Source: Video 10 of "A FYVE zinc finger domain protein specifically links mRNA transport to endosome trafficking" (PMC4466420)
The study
The authors work with the corn smut fungus Ustilago maydis, whose hyphae move endosomes, mRNAs and RNA-binding proteins over long distances. They study Upa1, a protein predicted to carry a PAM2 motif, ankyrin repeats, a lipid-binding FYVE domain and a C-terminal RING domain, and remove or mutate these parts one at a time.

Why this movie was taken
It is part of a set of C-terminal truncations. The hypha is from laboratory strain AB33, in which hyphal growth is induced by changing the nitrogen source; hyphae were induced for about 6-9 h. It expresses Upa1ΔR-Gfp, which lacks amino acids 1241-1287 including the RING domain and is fused to green fluorescent protein at its C-terminus. Single panel, one fluorescence channel, shown inverted, so darker means more Gfp signal. 150 frames, 200 ms exposure each; the printed clock runs from 0 to 29.8 s. Scale bar 10 µm. The paper does not say which end of the hypha is the growing tip.

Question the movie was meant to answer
Where is Upa1 without its RING domain found in the hypha, and how does its signal behave over time?

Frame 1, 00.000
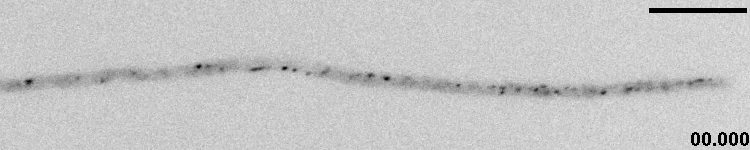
The hypha is a long, polarised fungal cell that relies on long-range transport. In *U. maydis*, earlier work showed early endosomes shuttling along microtubule bundles, with kinesin-3 and dynein driving opposite directions, and carrying mRNAs with the RNA-binding protein Rrm4. Upa1 has the parts of an endosomal adaptor: its FYVE domain should bind PI3P, the lipid that marks early endosomes, and PAM2 motifs typically bind MLLE domains, such as that of poly(A)-binding protein. RING domains often act in ubiquitin transfer. Removing the RING while keeping the FYVE domain asks whether Upa1 needs it to find endosomes and travel with them.

At the start, Upa1ΔR-Gfp is concentrated in many discrete puncta strung along the hypha, over a weaker diffuse signal that is probably cytosolic protein plus out-of-focus puncta. The truncated protein is therefore neither purely soluble nor gathered in one large aggregate. The puncta differ in intensity, and some lie close together toward the tapering end in view, which could be either pole. Their size and scatter fit endosomes, but without an endosomal marker small protein clusters remain possible. One frame cannot show transport; sustained, fast runs in both directions would favour motor-driven endosomes.

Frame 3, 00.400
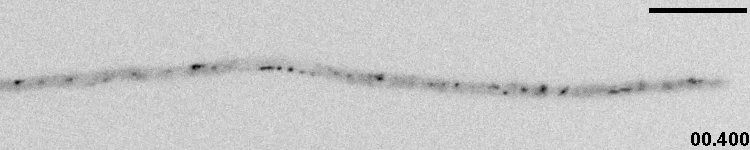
Puncta carrying Upa1ΔR-Gfp are already moving in opposite directions along the hypha, as expected if the truncated protein rides on motor-driven endosomes. Near the end farther from the taper, one bright punctum travels about 1 µm away from the tapering end in 0.4 s, while an elongated one near the bend covers a similar distance toward it. That is roughly 2-3 µm/s. Each keeps its direction over both steps, which is too far and too consistent for diffusion of a particle this size, and opposite directions rule out drift of the whole cell.

Other puncta hardly move, so the population includes paused or slow carriers. The elongated shape is partly blur from movement during the 200 ms exposure, but could also be several endosomes close together or a tubule.

Kinesin-3 and dynein are the probable motors. The RING is therefore probably dispensable for attachment to moving carriers, although these runs are too short to show persistence.

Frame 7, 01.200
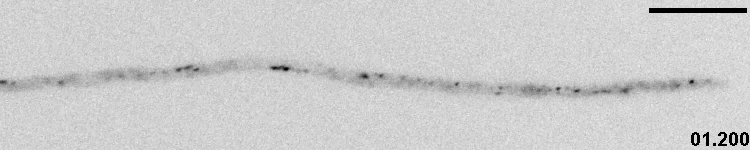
Upa1ΔR-Gfp carriers now sustain their runs. The punctum farthest from the taper and another midway along the hypha each continue away from the taper for about 1.5 µm in 0.8 s, while at least one nearer the taper moves steadily the other way. Speeds of roughly 1.5-2 µm/s, with direction kept through every step, strengthen the case for motor-driven endosomes over diffusing protein clusters.

The elongated signal at the bend advances, shortens into a compact spot, then nearly stalls at its rear and lengthens again. Because it is long even when slow, motion blur cannot be the main cause; it is probably several endosomes bunching and separating, though a tubule remains possible. The bright signal on the other side of the bend also resolves into several puncta as its leading part moves off. Such bunching could reflect carriers sharing a microtubule bundle with motors that pause independently. One small punctum midway stays fixed throughout, so not every Upa1ΔR-positive structure is engaged in transport.

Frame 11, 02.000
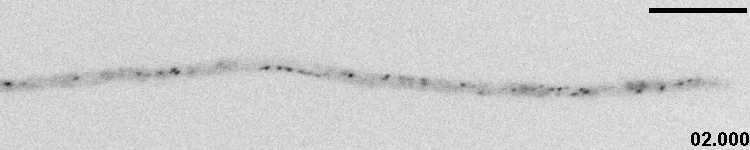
The carriers of Upa1ΔR-Gfp pass one another on the shared route. Near the taper, two puncta run away from it, each covering about 2 µm in 0.8 s (roughly 2.5 µm/s). They close on an oncoming punctum that had moved about 0.5 µm toward the taper and then stalled. The leading one slips past at a slightly different lateral position and keeps its direction, so the stalled carrier does not block it. Separate microtubules, or different tracks in one bundle, would explain this, though tracks are not labelled.

The elongated signal at the bend breaks into separate puncta. One leaves away from the taper at about 1 µm/s, while a faint streak extends the other way. This favours clustered endosomes over one stable tubule, although tubule fission is not excluded. Across the bend, two carriers instead converge; at this resolution that could be crowding rather than fusion.

Transport in both directions therefore continues without the RING, although how it compares with full-length Upa1 cannot be judged here.

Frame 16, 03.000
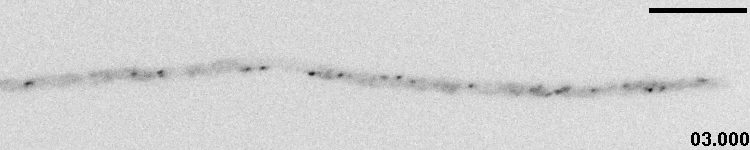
The cluster at the bend now comes fully apart, which argues for separate endosomes sharing a route rather than one stable tubule. Two Upa1ΔR-positive carriers about 1 µm apart part in opposite directions. One joins a neighbour running away from the taper at about 1.8 µm/s, the pair staying roughly 1.5 µm apart, while the other heads toward the taper at about 2.3 µm/s, opening a gap of about 5 µm. Each keeps its direction at every step. Either opposing motors dominate on neighbouring carriers, or the same motor pulls them along oppositely oriented microtubules; in other work, *U. maydis* endosomes run on such antiparallel bundles (PMC4148197).

The taper-bound carrier meets fainter puncta and becomes brighter and more compact. Overlap or fusion could explain this. Near the taper, several carriers likewise crowd together and then spread along the hypha again, as expected from temporary encounters.

At the far end, a punctum now travels toward the taper at about 2 µm/s. It is probably the earlier carrier turned back, because bright signal never left the edge of view at the turn, although a swap there is not excluded. Upa1ΔR thus stays on carriers through sustained runs in both directions.

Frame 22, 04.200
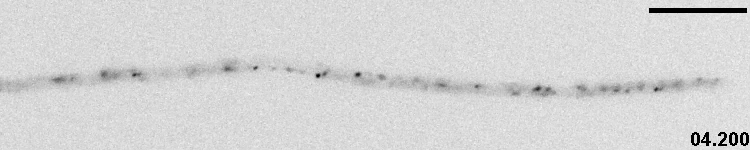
The hypha keeps Upa1ΔR-Gfp carriers running in both directions while others park. At the far end, the punctum heading toward the taper keeps its course for another 3 µm (about 2.5 µm/s), dimming as it goes, while one closer to the bend runs about 2.5 µm the other way.

In the stretch before the taper, an elongated signal separates into two carriers that leave in opposite directions, at about 2 µm/s away from the taper and 1.3 µm/s toward it. The one moving away meets neighbours, forms a very bright spot, then resolves into several puncta within about 0.4 s. Such brief brightening is better explained by overlap than by lasting fusion. Closer to the taper, two oncoming carriers appear to cross, blending briefly and then separating.

Meanwhile, the bright carrier beside the bend and another near the taper each creep about 0.7 µm and then stall. Of the pair leaving the bend, the leader keeps running at about 1.7 µm/s while the one behind it nearly stalls. Brightness therefore does not predict movement, and carriers on the same stretch pause independently, so pausing probably reflects motor engagement or local tracks rather than Upa1ΔR loading.

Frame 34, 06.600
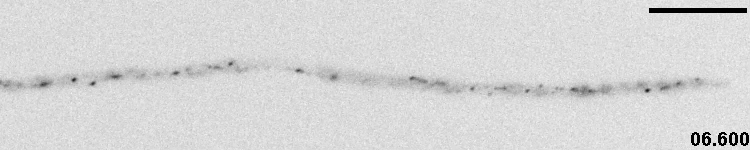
The Upa1ΔR-Gfp carriers now show long, unbroken runs and change partners as they go. One past the bend moves toward the taper for about 5.6 µm in 2.4 s (roughly 2.3 µm/s) with no visible pause. The carrier from the far end runs farther still.

That far-end carrier meets an oncoming one at about 2 µm/s and the two blend at 5.2 s. Afterwards one signal leaves away from the taper at about 2.4 µm/s and another continues toward it at the incoming speed, while a third lags and nearly stalls. Matching speeds before and after favour crossing over two simultaneous reversals. If so, the far-end carrier has covered about 11 µm in under 5 s, so the truncated protein stays attached through a long motor-driven run.

Beside the bend, the parked bright carrier resolves after about 5.0 s into two dimmer puncta that end about 3.5 µm apart. It was probably two overlapping endosomes, though fission is possible.

Near the taper, one bright carrier sits still for over a second, then creeps about 1 µm away from it. A fainter one, which had run to within about 1 µm of the tapering end, turns back and covers nearly 4 µm.

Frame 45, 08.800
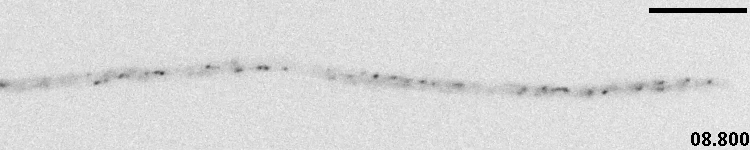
Parked Upa1ΔR-Gfp carriers can resume long runs without losing their label. Near the taper, a bright punctum, probably the one seen parking and then creeping, now runs about 4.4 µm away from it in 2.2 s (roughly 2 µm/s) without visible pause. Motor engagement therefore seems to switch while Upa1ΔR stays bound.

Toward the far end, an elongated signal moves away from the taper, slows from nearly 3 to about 1.3 µm/s as it condenses into a very dark spot, then resolves into two puncta. Both keep the same direction about 1 µm apart, and the leader leaves view. Two endosomes, one catching the other, would explain this; fission remains possible.

Nearby, one carrier stays parked while another passes it toward the taper at a different lateral position. Ahead, a carrier moves steadily taper-ward at about 2 µm/s until it meets one that had run the other way and stalled. Stalled carriers thus need not block traffic.

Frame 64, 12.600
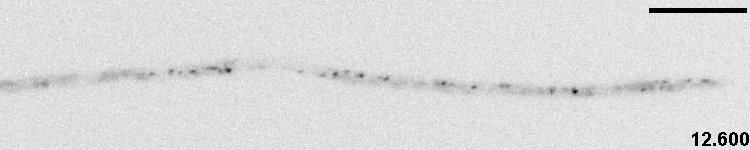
The hypha redistributes its Upa1ΔR-Gfp carriers, and some now turn round. Near the taper, puncta twice run to within about 1-1.5 µm of the end, wait under a second and head back (from about 9.2 and 12.2 s). This could be one shuttling carrier or several. In other work on *U. maydis*, dynein picks up endosomes mainly at microtubule plus ends (PMC4148197), so tracks probably end there. On the far side of the bend, a parked carrier and the one that reached it leave as one spot toward the taper, the parked one thus probably reversing.

From about 10 s, a punctum just past the bend and another farther along each advance roughly 4 µm toward the taper in 2 s. Carriers on the other side of the bend collect in a row, so the stretch between is left with few puncta, probably a temporary traffic imbalance, although part of it may be out of focus.

In the half nearer the taper, converging carriers lie side by side at 10.0 s, consistent with parallel tracks. One bright carrier appears to stall for over a second; a neighbour closes on it, and a single, very intense spot sits about 0.9 µm closer to the taper by 12.6 s. Overlap probably explains it, but fusion is not excluded.

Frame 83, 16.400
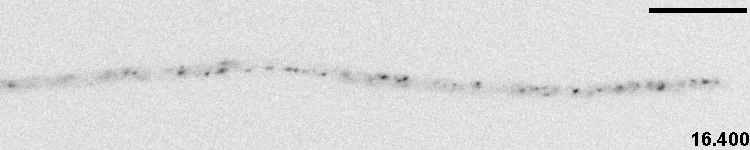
The hypha refills the stretch past the bend that had been nearly empty, so that gap was mainly a passing traffic imbalance; loss of focus is now a weaker explanation. By 16.4 s several Upa1ΔR-Gfp carriers are spaced along it, while the row at the bend loosens into puncta at two lateral positions, as parallel tracks would allow.

About midway along the hypha, one bright carrier clearly changes direction. It had arrived running toward the taper, stays parked until about 13.6 s, then runs about 4.5 µm back by 15.8 s (roughly 2 µm/s). It stands well apart from other bright carriers at the turn, so true reversal is more likely than crossing. It then meets an oncoming carrier, they blend into one intense spot at 15.8 s and by 16.4 s two puncta lie about 1.8-2.2 µm apart, so they probably crossed. Another very dark spot, at 13.8 s, also spreads into weaker puncta by 14.4 s, again favouring overlap over lasting fusion.

Near the tapering end, another punctum arrives, waits under a second and starts back. The intense spot farther from that end dims as a second punctum appears beside it, so it too was probably overlapping carriers. What remains stays parked throughout these 3.8 s. Without the RING, Upa1 thus remains on travelling, turning and long-paused carriers.

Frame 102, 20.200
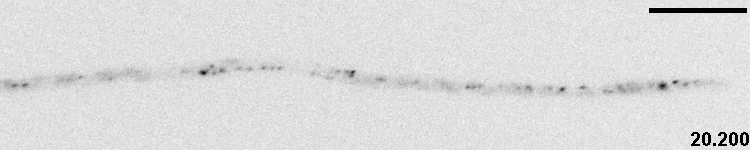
The hypha gives a second clear case of one Upa1ΔR-Gfp carrier changing direction. On the far side of the bend, an isolated punctum drifts about 1.4 µm away from the taper by 17.6 s, lingers, then turns back, accelerating to roughly 2 µm/s and covering nearly 4 µm. With few close neighbours at the turn, true reversal is much more likely than crossing. In other work on *U. maydis*, an endosome turns either by binding a dynein or by kinesin-3 hopping onto an oppositely oriented microtubule in the bundle (PMC4148197); this movie cannot tell which. The carrier ends in a dark cluster at the bend, probably by overlap.

Midway along the hypha, a carrier also turns at about 17.0 s and joins a parked one about 2 µm away. The merged spot moves about 3 µm away from the taper from 18.4 s, slowing to about 1.4 µm/s as it meets a slower group. By 20.2 s two puncta sit nearly side by side, so close contact need not mean fusion.

The long-parked carrier starts to creep away from the taper at about 18.4 s, covers about 1.5 µm at roughly 1 µm/s, and stops again by 19.8 s. Upa1ΔR therefore stays bound through changes in both direction and motor engagement.

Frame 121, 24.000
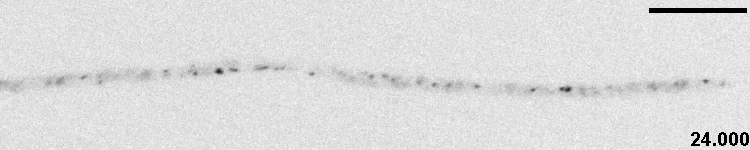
Upa1ΔR-Gfp carriers keep regrouping, with crowding and parking at changing places. The intense cluster at the bend loosens into several puncta at two lateral positions by 20.8 s, and the dark spot near the taper also gives way to weaker signal. This again favours brief overlap over lasting fusion.

In the sparse stretch just past the bend, one fairly isolated punctum moves about 1.9 µm away from the taper between 22.8 and 24.0 s (roughly 1.6 µm/s). Near the taper, a carrier advances about 3.7 µm toward the end by 22.8 s, then lingers, stopping where earlier arrivals turned back, and by 24.0 s it may be starting back. A fainter punctum sits about 1 µm closer to the end, so either tracks reach different distances or the stop comes from a change of motor rather than the last usable track.

Farther back, a bright signal, probably the carrier that had crept there, stays within about 0.6 µm from 20.2 s while neighbours come and go; at 24.0 s it is two adjoining dark puncta. Carriers probably gather around a paused one, as at the bend, so Upa1 without its RING remains on both parked and moving carriers.

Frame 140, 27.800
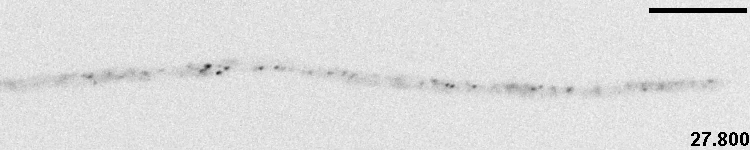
Near the taper, a stalled Upa1ΔR-Gfp carrier reverses. The punctum that arrived there and stayed put now turns back, covering about 6 µm away from the taper by 27.2 s (roughly 1.9 µm/s) before slowing. It is followed step by step through the turn and the first 4 µm; later neighbours and dimming make its identity less certain. It repeats the earlier turns near this end, as expected if carriers change motor or microtubule where tracks end. The carrier just past the bend probably also continues away from the taper, adding about 5 µm at 1.4 µm/s.

The two adjoining puncta farther back part. One stays within about 0.2 µm throughout, while the intense signal moves about 2.8 µm away from the taper by 26.6 s, then stalls and resolves into weaker puncta. Its intensity was therefore probably overlapping carriers.

At the bend, one punctum also stays parked for all 3.8 s while others rearrange beside it, supporting gathering around a paused carrier. Without its RING, Upa1 remains on carriers through running, pausing and reversal.

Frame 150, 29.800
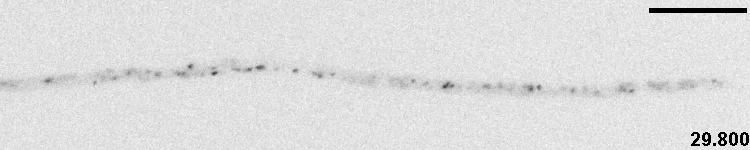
The hypha ends the movie with Upa1ΔR-Gfp still on both running and parked carriers. Toward the far end, one punctum keeps a steady course away from the taper for about 4 µm (roughly 2 µm/s).

At the bend, the parked carrier stays within about 0.4 µm, while its brightest neighbour creeps for a second, then leaves away from the taper at about 1.5 µm/s. Another carrier, running toward the taper at a similar speed, meets a slower oncoming one. Together they make an intense spot by 29.2 s, which spreads into several puncta by 29.8 s, again favouring overlap over lasting fusion. Pausing thus seems local to each carrier, probably through its motors or track.

Over 30 s, therefore, Upa1 lacking its RING stays mostly on bidirectionally moving puncta, as expected if the remaining FYVE domain binds endosomes. Their identity still needs an endosomal marker, and subtler effects on loading, speed or mRNA transport need comparison with full-length Upa1.

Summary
The hypha moves Upa1ΔR-Gfp as many discrete puncta, probably early endosomes that the remaining FYVE domain binds through PI3P. In other work on *U. maydis*, kinesin-3 and dynein drive such endosomes both ways along bundles of antiparallel microtubules (PMC4148197). From 0 s the protein is mostly punctate over a weaker diffuse signal, and by 0.4-1.2 s carriers run both ways at about 1.5-3 µm/s. Their persistence fits motor transport rather than diffusion: one runs about 8 µm by 5.0 s and, if it crossed an oncoming carrier, about 11 µm by 6.6 s. Carriers also park and restart: one near the taper rests and creeps before 6.6 s, then runs 4.4 µm by 8.8 s. Others reverse, midway along the hypha at about 13.6 s and beyond the bend at about 17.6 s. Near the tapering end, puncta repeatedly arrive, wait and turn back (about 4, 9, 12, 16 and 23.5 s). Carriers crowd into brief intense spots that usually spread again, and a sparse stretch past the bend at 12.6 s refills by 16.4 s. Bidirectional traffic continues to 29.8 s. The overall signal falls by about half, probably by bleaching, as it also fades with full-length Upa1; the puncta do not dissolve into the diffuse pool.

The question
The movie answers this largely. Upa1 without its RING domain lies mainly on puncta spread along the hypha (0 and 29.8 s). These run in both directions (0.4-2.0 s; 4.2-6.6 s), park and restart (to 8.8 s), and reverse (13.6 and 17.6 s). The RING is therefore not required for Upa1 to associate with moving carriers over these 30 s. The study's companion movies support this reading. Full-length Upa1 (Video 1) shows similar puncta density and speeds, about 1.5-2 µm/s in both, and also turns near the end of the hypha. Upa1 lacking FYVE and RING together (Video 11) is spread through the cell with no comparable traffic, which points to the FYVE-containing region for attachment. Benomyl, which destabilises microtubules, stops the fast runs of full-length Upa1 (Video 4). One hypha per strain cannot exclude subtler changes in loading, speed or run length. This movie has no endosomal marker, and it does not show whether mRNA transport or hyphal growth is affected.

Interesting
1. Carriers turn repeatedly about 1-1.5 µm from the tapering end, which could be either pole. In other work, dynein picks up endosomes mainly at microtubule plus ends (PMC4148197), so tracks may end there. The turns are clear; their cause, and whether one carrier or several make them, is not. Imaging Upa1 with a plus-end marker and labelled dynein would test this.

2. A carrier signal stays within about 1 µm at one site on the bend from about 13 s to the end, and others gather around it (20.2 and 24.0-29.8 s). Another site nearer the taper holds a carrier for several seconds at a time. Microtubule ends or overlaps, or a neighbouring organelle, could favour pausing. I am moderately sure of the gathering, but one hypha cannot show that the sites are special. Mapping pauses against labelled microtubules and organelles in many hyphae would test it.

3. The two well-isolated reversals (13.6 and 17.6 s) show that direction is not fixed for a carrier. Binding a dynein, or kinesin-3 hopping to an oppositely oriented microtubule, could each cause this. Confidence in the reversals is good; the mechanism is open. Motor mutants and labelled microtubule polarity would separate the two, and sparse photoactivation would separate reversal from crossing elsewhere.

